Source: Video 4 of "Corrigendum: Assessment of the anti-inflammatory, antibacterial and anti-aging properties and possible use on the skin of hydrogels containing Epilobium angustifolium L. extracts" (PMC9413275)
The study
The authors prepare hydrogels with dry ethanol (HEa-EtOH), isopropanol (HEa-iPrOH) or water (HEa-WA) extracts of the plant and test them for possible use on skin, including antioxidant activity, skin penetration and wound healing.

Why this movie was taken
It is one of four videos, captioned CTRL, HEa-iPrOH, HEa-EtOH and HEa-WA. By file order this one should be HEa-WA, the water-extract hydrogel; no label in the frames confirms this. It appears to be a wound-gap assay on a layer of cultured cells. The corrigendum does not name the cells (elongated, fibroblast-like; possibly human skin fibroblasts), the dose or how the gap was made. Single panel, transmitted light, grey scale, apparently no fluorescent marker. The printed clock runs from 2022.02.03 17:16:42 to 2022.02.04 05:16:40, about 12 h; about 62 distinct images suggest one every 12 min or so. Scale bar 500 µm.

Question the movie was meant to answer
How do the cells bordering the gap behave over time under this treatment, and does the width of the gap change?

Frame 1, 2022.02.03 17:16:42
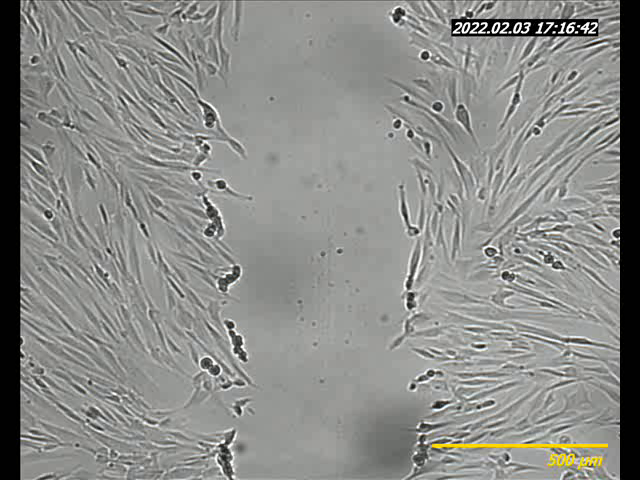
Two sheets of spindle-shaped, fibroblast-like cells face each other across a bare strip roughly 500 µm wide. Cells like these grip the substrate through integrin adhesions and pull with actomyosin. In a confluent layer, they align with their neighbours, which restrict one another's movement. In other fibroblast cultures, removing those neighbours frees the border cells to polarise: Rac-driven actin pushes a protrusion into the open space, new adhesions anchor it, and contraction brings the body and rear along. Fibroblasts bind each other more loosely than epithelial cells, so they tend to cross as individuals or loose streams. The assay asks whether border cells do this under the treatment, presumably the water-extract hydrogel, and whether migration, with perhaps some division, narrows the gap within 12 h.

At this point the gap is open, with only scattered particles inside it and no spread cells bridging it. Rounded, dense cells and clumps line both borders, probably cells torn or detached when the gap was made, though some could be rounding for division. Behind them, the cells remain spread and aligned in local bundles, so the sheets look largely intact. On one border, two cells already extend tapered processes into the space; a single frame cannot show whether these are advancing or are remnants of stretched cells.

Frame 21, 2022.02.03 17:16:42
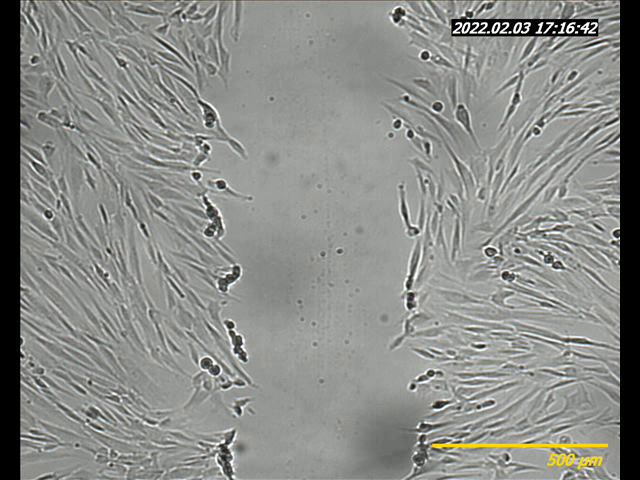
The cells have not visibly changed, and the printed clock still reads 17:16:42, so this is almost certainly the opening image held on screen and not a period in which the cells stayed still. The two tapered processes reach no farther into the gap, the rounded cells and clumps keep their places along both borders, and the bundles behind them hold the same alignment. This stillness therefore says nothing about whether the treatment slows the border cells. It also leaves open whether those processes are advancing protrusions or stretched remnants, and whether any rounded cell is dividing, dying or reattaching. This state serves as the starting point for measuring later movement and gap width.

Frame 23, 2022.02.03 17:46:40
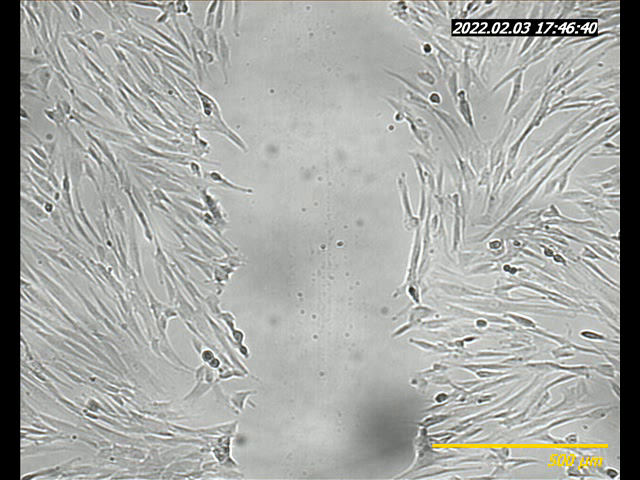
Many cells along both borders are recovering their grip on the substrate. In 30 minutes, much of the rounded, dense material has given way to flatter cells with jagged or tapered outlines. A compact pair on one border has become a tapered form, and the beaded row below it has largely flattened. Probably these cells lost adhesions or recoiled when the gap was made and are now rebuilding integrin contacts and extending actin. Some material may instead have detached. This suggests much of what I called torn or detached was living cells still attached.

The sheets have not yet advanced: gap width is essentially unchanged, and the two tapered processes reach no farther once a slight drift of the whole field is discounted. Respreading seems to come before any net migration. Several rounded cells behind the borders persist, and one spindle cell there has shortened into a dense body, perhaps contracting or entering division, but no split is visible.

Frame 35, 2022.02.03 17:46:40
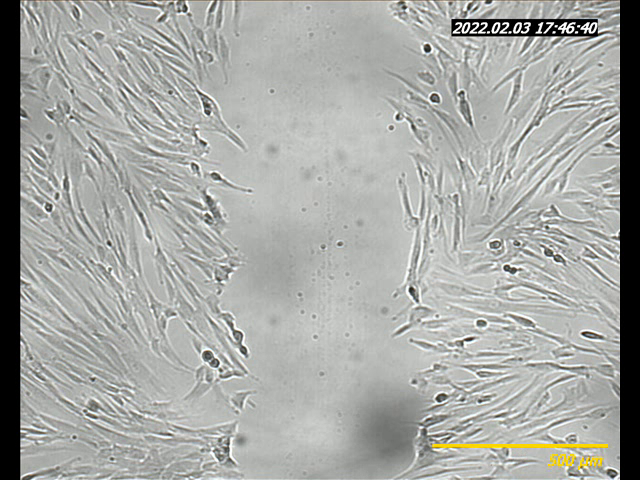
The cells show no new behaviour here, because the printed clock still reads 17:46:40 and this is the same recorded moment held on screen. The freshly flattened border cells keep their jagged outlines, the two tapered processes end where they did, and the rounded cells behind the borders stay round. The lack of movement is therefore not a pause in respreading or an effect of the treatment.

It also leaves the open questions where they were. The shortened, dense spindle cell could still be contracting or preparing to divide, and the tapered processes could still be protrusions or stretched remnants. Gap width at 30 minutes remains essentially the starting width, so any narrowing by migration has yet to show.

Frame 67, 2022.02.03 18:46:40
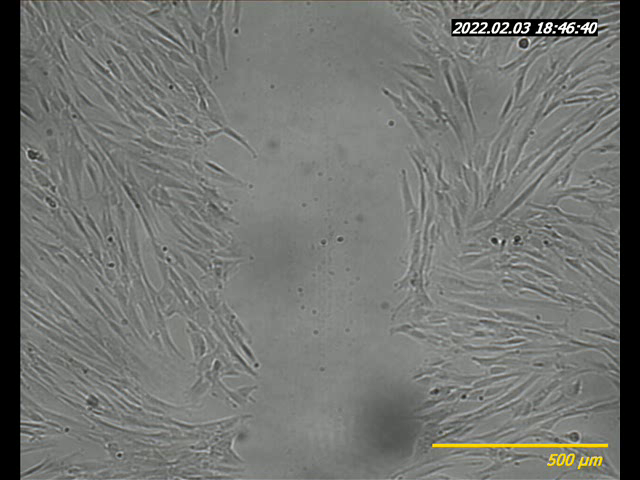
The border cells are completing their respreading and beginning to reach into the gap. Most of the remaining rounded cells flatten within the first half hour, before the image dims, so the dimming does not explain the change. The beaded row on one border has become slender spindles, one now ending farther into the gap, and the upper tapered process reaches roughly 40 µm farther after correcting for drift. Other short points have appeared along that border, consistent with actin-driven protrusion onto free substrate. The lower tapered process gains nothing as its body flattens. The facing border barely advances, and some of its outer cells still lie along the edge, so mean gap width has hardly narrowed.

The shortened, dense spindle cell has elongated again without splitting, which favours transient contraction over division. A few compact bodies stay round behind that facing border, possibly dying cells or debris, and other rounded cells have appeared elsewhere in both sheets. Without the control, no treatment effect can be inferred.

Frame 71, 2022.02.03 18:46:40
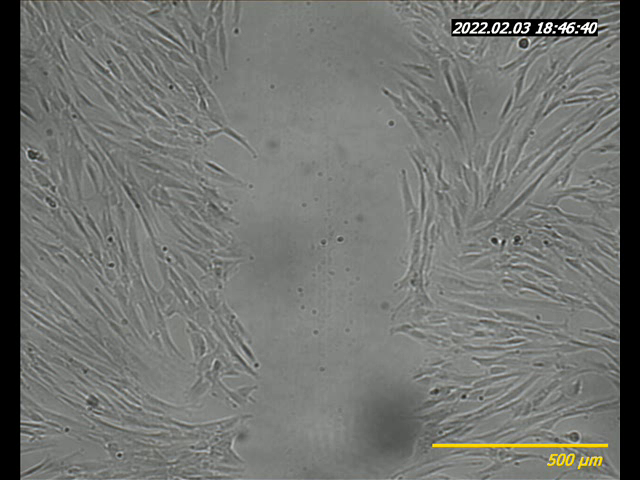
The cells show no new behaviour here: the printed clock still reads 18:46:40, so this is the same recorded moment at 90 minutes, held on screen. The upper tapered process, the slender spindles that replaced the beaded row and the outer cells lying along the facing border all keep their shape and reach. That stillness is not a stall in protrusion or an effect of the treatment, and mean gap width stays close to its starting value.

The held view does show how differently the border cells are oriented. Many on the more active border point obliquely into the gap, whereas a bundle midway along the facing border runs parallel to it. Fibroblasts generally migrate along their long axis, so that bundle would probably have to turn before crossing, which may explain why this stretch has barely advanced. Later frames can test this by showing whether those cells reorient or whether neighbours already pointing inward pass them.

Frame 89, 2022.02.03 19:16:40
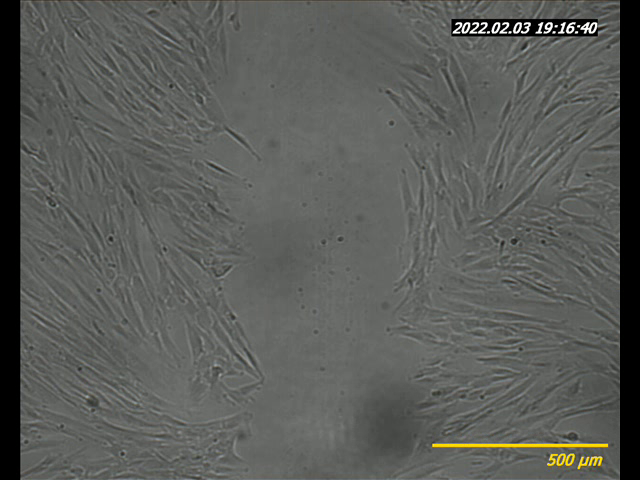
The foremost cells on both borders are now extending into the gap, though the sheets behind them have hardly moved. The upper tapered cell gains about 15 µm at its tip, and the side arm at its rear has faded, leaving a thin trailing strand. That fits a cell whose front is gripping the substrate while its rear starts to let go, and makes a passive remnant less likely. Lower on the same border, paired spindles have lengthened to a point farther along and slightly farther in, so much of their extension is oblique.

On the facing border, an inward-pointing tip gains roughly 10-15 µm while the bundle parallel to the edge has not turned. This fits the idea that starting orientation limits crossing, but the difference is still small. One round body behind this border is gone, either respread or detached, and a rounded cell in the opposite sheet has become less compact. The gap remains wide open.

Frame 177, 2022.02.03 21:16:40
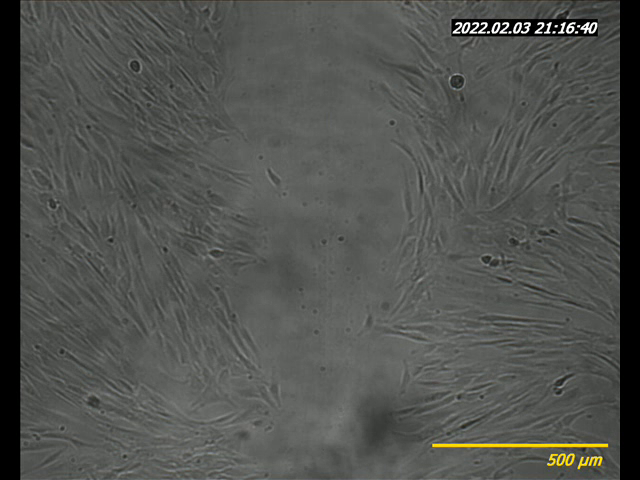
The most advanced border cells are now completing the migration cycle, and one has left its sheet. The upper tapered cell's tip gains roughly 100 µm in two hours; late in the interval its long tail disappears and it shortens into a compact spindle alone in the gap. The front probably held while rear adhesions released under actomyosin tension, so this was an active migrating cell, not a stretched remnant. The lower spindles also advance, still obliquely. On the facing border, cells already pointing inward move ahead while the edge-parallel bundle has hardly turned, further supporting the orientation idea.

Both sheets also show transiently rounded cells. Behind the facing border, a spindle becomes a tight pair of round bodies within 30 minutes, most likely mitosis, though chromosomes are not visible. Such pairs suggest the cells are still cycling under treatment, but the gap's modest, uneven narrowing so far comes from leading cells migrating.

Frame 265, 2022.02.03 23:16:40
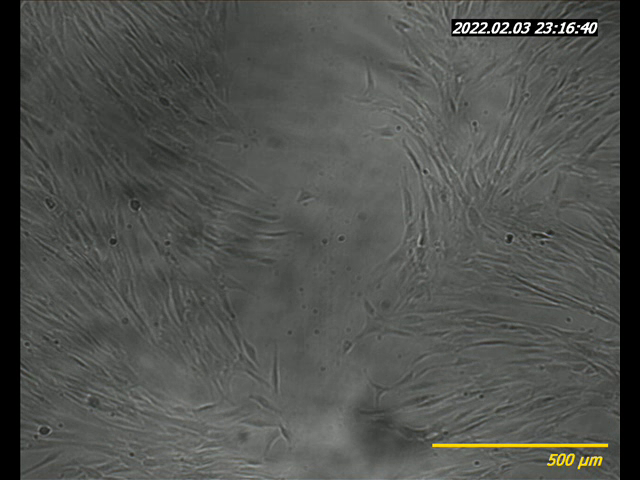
Cell division now has its clearest support: behind the upper facing border, one rounded cell becomes a tight cluster within 30 minutes, then two adjacent spindles by one hour, and flattens into the sheet. That sequence fits mitotic rounding, cytokinesis and daughters rebuilding adhesions. The earlier pair also respreads as elongated cells, strengthening its mitotic reading. Within the edge-parallel bundle itself, a spindle rounds up by 22:46 and is a slim dense body half an hour later, so this border region may be dividing too, though no second daughter is resolved yet. So some cells still complete division here, but at or behind the front they add little to closure so far.

Closure still comes mainly from migration. The lone cell crosses about 100 µm more, but it repeatedly shortens, swings round and broadens into a triangle, as if rival protrusions compete to set its direction without neighbours to align it. A streaming group from its home border follows, gaining roughly 80 µm. Individual cells now also step out of the facing border above and below the edge-parallel bundle, which remains largely unturned. The gap therefore narrows unevenly, to about 200 µm in its lower part but over 300 µm beside that bundle.

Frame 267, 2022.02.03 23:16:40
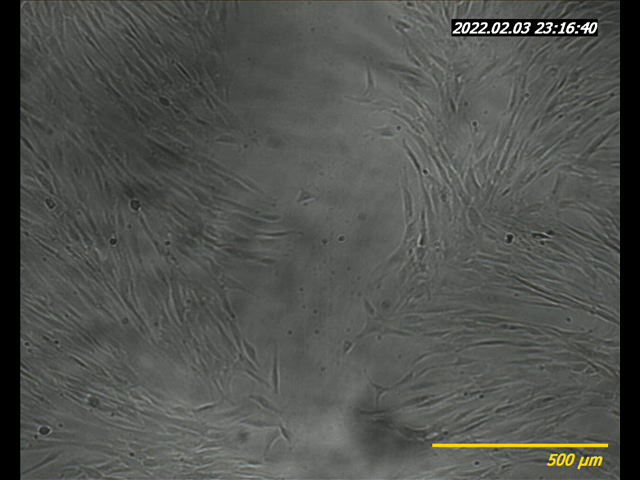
The cells show no new behaviour here: the clock still reads 23:16:40, so this is the same six-hour moment held on screen. The triangular lone cell, the stream behind it and the edge-parallel bundle keep their shape and position, which is not a stall in migration or an effect of the treatment.

The held view does show how alignment inside the facing sheet may shape closure. Just behind the edge-parallel bundle, cell groups with different orientations meet. Above that meeting point they run steeply or parallel to the edge; below it, long spindles point almost straight into the gap, and there the gap is narrowest, at about 200 µm. In other fibroblast cultures, neighbours guide one another along such shared axes. Probably the lower cells can simply move forward, while the bundle must turn first, though uneven starting edges could also contribute.

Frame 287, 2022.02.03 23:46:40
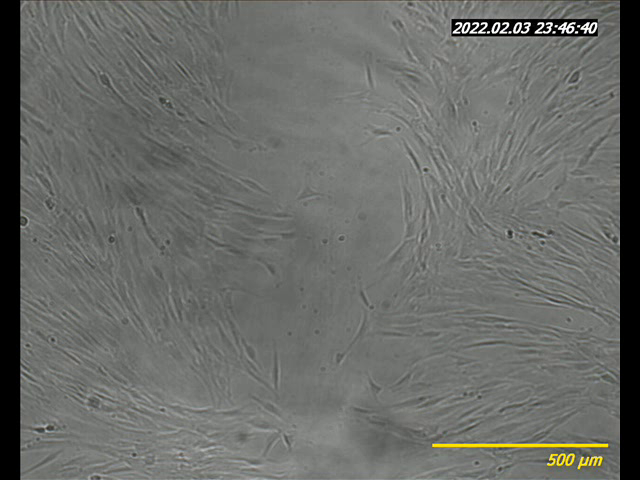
Cells inside the sheets are rounding and respreading while the leading cells edge forward. Deep in the lone cell's home sheet, one round body gives way to a tapered form in line with its neighbours, so it has probably regained adhesion. Whether it divided first is unclear. Near the lower edge of that sheet, another round cell has become two dense bodies side by side, and an oval cell higher up now looks paired. Both fit late division, but separate spreading daughters are needed to confirm it. A third spindle has thickened into a dense body with a long tail, perhaps contracting or starting to round.

At the front, the streaming tips gain roughly 30-40 µm and close in on the lone cell, which stays triangular and gains little, consistent with unresolved polarity. Opposite, a cell below the edge-parallel bundle moves about 40 µm, mostly along the gap and only slightly across it, with a long process trailing behind. The bundle itself remains largely unturned, though its lower end shows a clearer oblique extension into the gap.

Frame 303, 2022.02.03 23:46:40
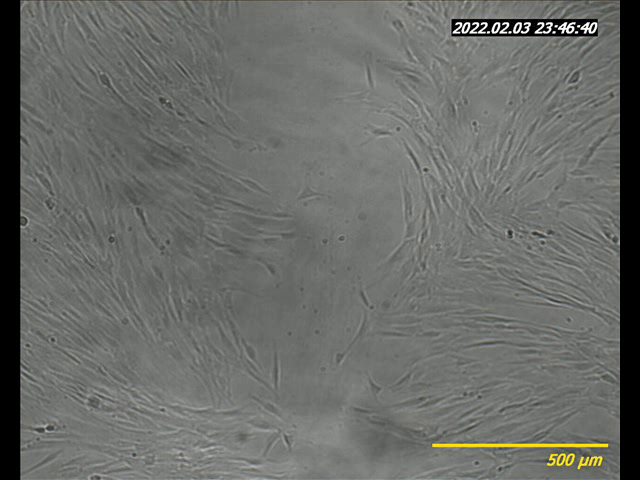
The cells show no new behaviour here: the printed clock still reads 23:46:40, so this is the same moment, six and a half hours in, held on screen. The triangular lone cell, the streaming tips behind it and the edge-parallel bundle keep their shape and reach, which is not a stall in migration or an effect of the treatment. The paired dense bodies in the lone cell's home sheet also remain unresolved as possible divisions.

The held view does show that the cell advancing below the edge-parallel bundle carries its thick body at the front, with a long thin process still stretched back toward its own sheet. Probably its body has moved forward faster than its rear adhesions have let go, much as the lone cell looked before it lost its tail. If so, later frames should show this process retracting and the cell shortening; if the process persists, the cell may still be held by its neighbours or the substrate.

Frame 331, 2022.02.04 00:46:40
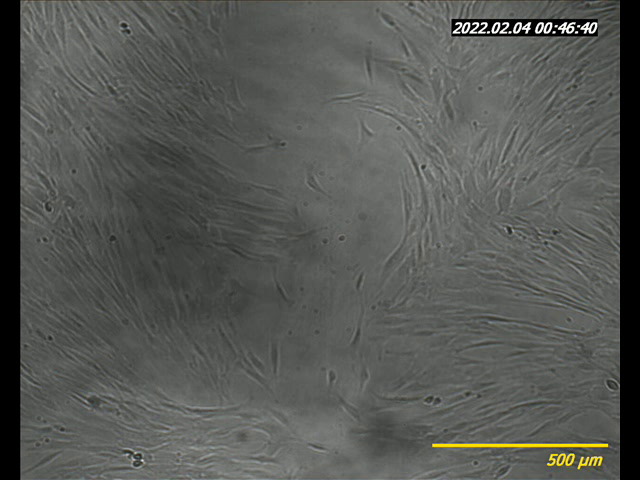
The border cells are now leaving as individuals, and much of their movement runs along the gap instead of across it. A spindle at the lower end of the stream breaks away and travels roughly 80 µm, mostly lengthwise. A thin process from the stream reaches about 90 µm farther in, leaving about 200 µm to the edge-parallel bundle, still unturned. The lone cell holds its triangle for half an hour, then narrows into a short spindle, as if one axis has won.

Below the bundle, the thick-fronted cell is soon compact, but a spindle remains where its tail lay. The long "tail" was therefore probably partly a second cell following it, not just slow rear release.

Near the lower facing border, one round body becomes a tight pair within 30 minutes. Higher in that sheet, an oval cell pairs and then starts to elongate. Both fit mitosis. The dense, long-tailed cell opposite shows two dark lobes in line at 00:16 before it flattens, so division and transient contraction both remain possible; no separate daughters can be made out.

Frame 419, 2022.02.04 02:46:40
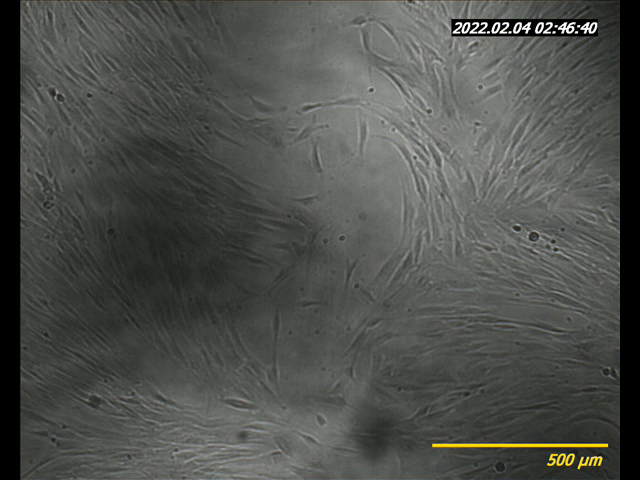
The two sheets are nearly meeting in the upper gap. A leading cell from the facing border extends along the arch above the edge-parallel bundle, its trailing process still reaching back, while cells from the opposite border approach it; only tens of micrometres now separate them. The bundle itself has still not turned, so closure flows around it, and a space of over 200 µm persists beside it. Beyond the stream's tip, one small spindle now stands alone, though dimming obscures the tip itself.

The lone cell, having settled on an axis, doubles back: it stretches into a long-tailed spindle, its body moving roughly 70 µm along the gap toward the upper arch, then shortens within the last half hour in another cycle of rear release. This retraces part of its earlier path, so its speed adds little closure. The spindle that broke from the stream does the reverse. It contracts to a compact body for about an hour, then re-extends crosswise, ending roughly 90 µm farther across the gap. Cells without neighbours can therefore turn either way.

Behind the bundle, a cell rounds, appears as two short parallel bodies by one hour, and blends into the sheet by 90 minutes, most likely mitosis with respreading daughters.

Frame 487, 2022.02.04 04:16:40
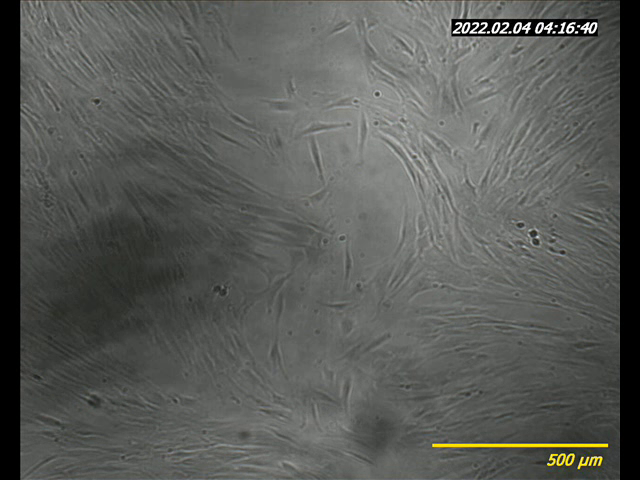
Individual cells are now bridging the gap before either sheet arrives as a continuous front. Along the upper arch, the last space of tens of micrometres is giving way to a loose chain of spindles from border to border. The cells mix so closely that I cannot tell which crossed, and spaces remain between them. Just below, one spindle lengthens across the gap while the lone cell beside it stretches along it, so these cells still share no common axis.

Lower down, the spindle that broke from the stream and turned crosswise barely moves for 30 minutes, then shortens and travels roughly 75 µm toward the facing border by the end. That fits rear adhesions releasing, and unlike the lone cell it adds to closure. The edge-parallel bundle still has not turned, but it is not static: its innermost cell slides roughly 45 µm along the bundle's own axis, uncovering the row behind it. These cells migrate along the border instead of into the gap, so about 200 µm stays open beside them.

One parallel pair in the facing sheet is blending in, as respreading daughters would. A dense pair appears in the opposite sheet within the last half hour, possibly mitosis, but no rounding stage was seen and detached material could look similar.

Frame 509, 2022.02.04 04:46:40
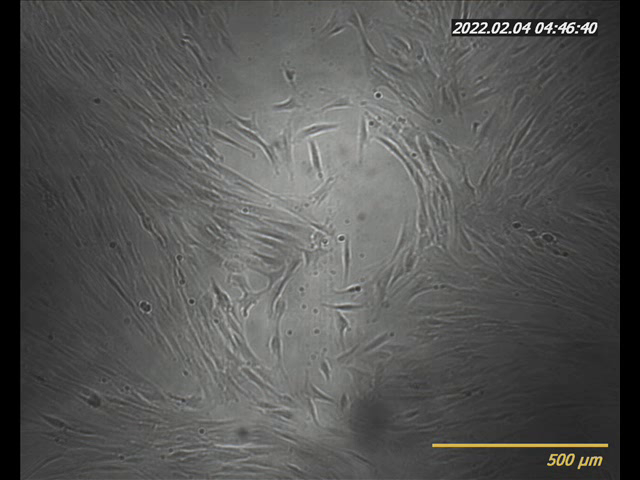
Several cells inside the gap are shortening and resetting their shape, so bridging has not become a continuous seal. In the upper chain, one crosswise spindle loses over a third of its length and curls into a compact form, and another shortens slightly. Probably adhesions at one end are letting go under actomyosin tension, leaving the bridge loose. Lower down, the spindle that jumped toward the facing border gains only about 20 µm, while a short spindle now lies just ahead of it, where only a small dark body was visible. Individual cells are thus filling this stretch. The edge-parallel bundle remains unturned. Its innermost cell slides another 20 µm or so along the bundle's axis, leaving the row behind as the new inner rim about 40 µm farther back, so over 200 µm stays open there. The stream's tip now shows a cluster of bright-rimmed lobes, perhaps ruffles or blebs, though sharper focus could simply have revealed them.

The dense pair in the opposite sheet is gone; a thick, tapered cell lies in its place, but a similar clump now sits about 200 µm away. Respreading after division or drifting detached material could explain this, so its mitotic reading stays unproven. Lifted dimming and sharper detail reveal many cells in that sheet, so their appearance is not evidence of growth.

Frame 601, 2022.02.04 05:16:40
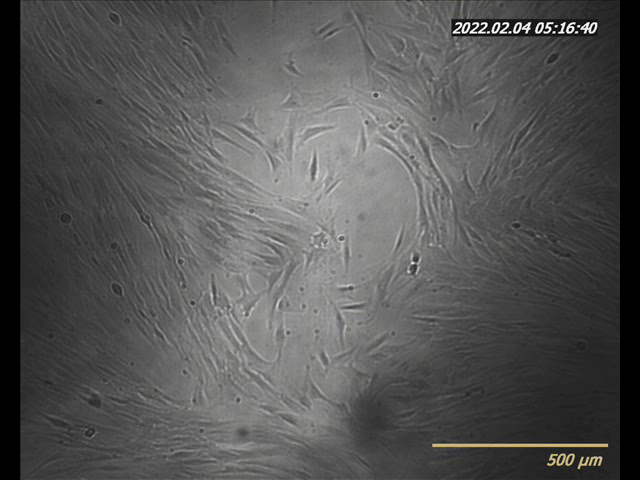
The leading cells end the 12 hours still reshaping independently, leaving a patchy network and not a seal. The lengthwise spindle in the upper chain loses about a quarter of its length and thickens, and a thin neighbour near the arch also shortens, consistent with adhesions letting go under actomyosin tension. The curled cell opens into a small triangle, as if re-extending along rival axes. Lower down, a compact cell stretches lengthwise while the crosswise spindle beside it gains only about 20 µm. The cell that slid along the edge-parallel bundle now stands clear at its lower end, but the bundle never turned, and over 200 µm beside it stays open.

A dense pair appears just behind that lower end. Half an hour earlier a thickened oval cell lay within about 20 µm of the same place, so rounding and division is the likelier reading, although respreading daughters have not been seen and detached material is not excluded. Compact bodies come and go elsewhere in both sheets. Over the whole movie, individual migration narrowed the gap unevenly; one field cannot show what the treatment contributed.

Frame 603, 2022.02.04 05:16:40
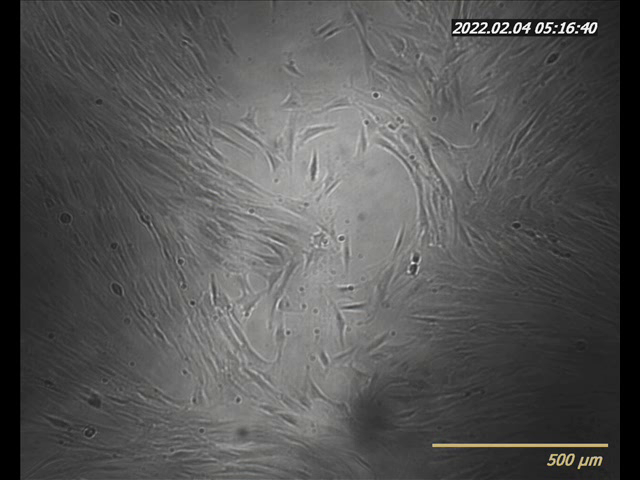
The cells show no new behaviour here: the printed clock still reads 05:16:40, so this is the closing image held on screen, not migration stopping at 12 hours. The small triangular cell, the crosswise spindles lower down and the dense pair near the edge-parallel bundle all keep their shape and place. That pair therefore remains a probable but unconfirmed division.

The held view does show how alignment depends on neighbours. Cells still packed in the stream share one axis pointing into the gap, whereas those that have left it lie at many angles, some triangular, as if contact guidance is lost once they separate. The edge-parallel bundle instead follows a smooth concave arc around the remaining open space. In epithelia, concave edges pull together through a shared actomyosin cable (PMC4510701), but fibroblasts around a gap in a collagen gel migrated along its edge without one (PMC4799373). The lengthwise sliding already seen in this bundle fits the second picture better. Shared tension could still help hold the arc, but shape alone cannot show it.

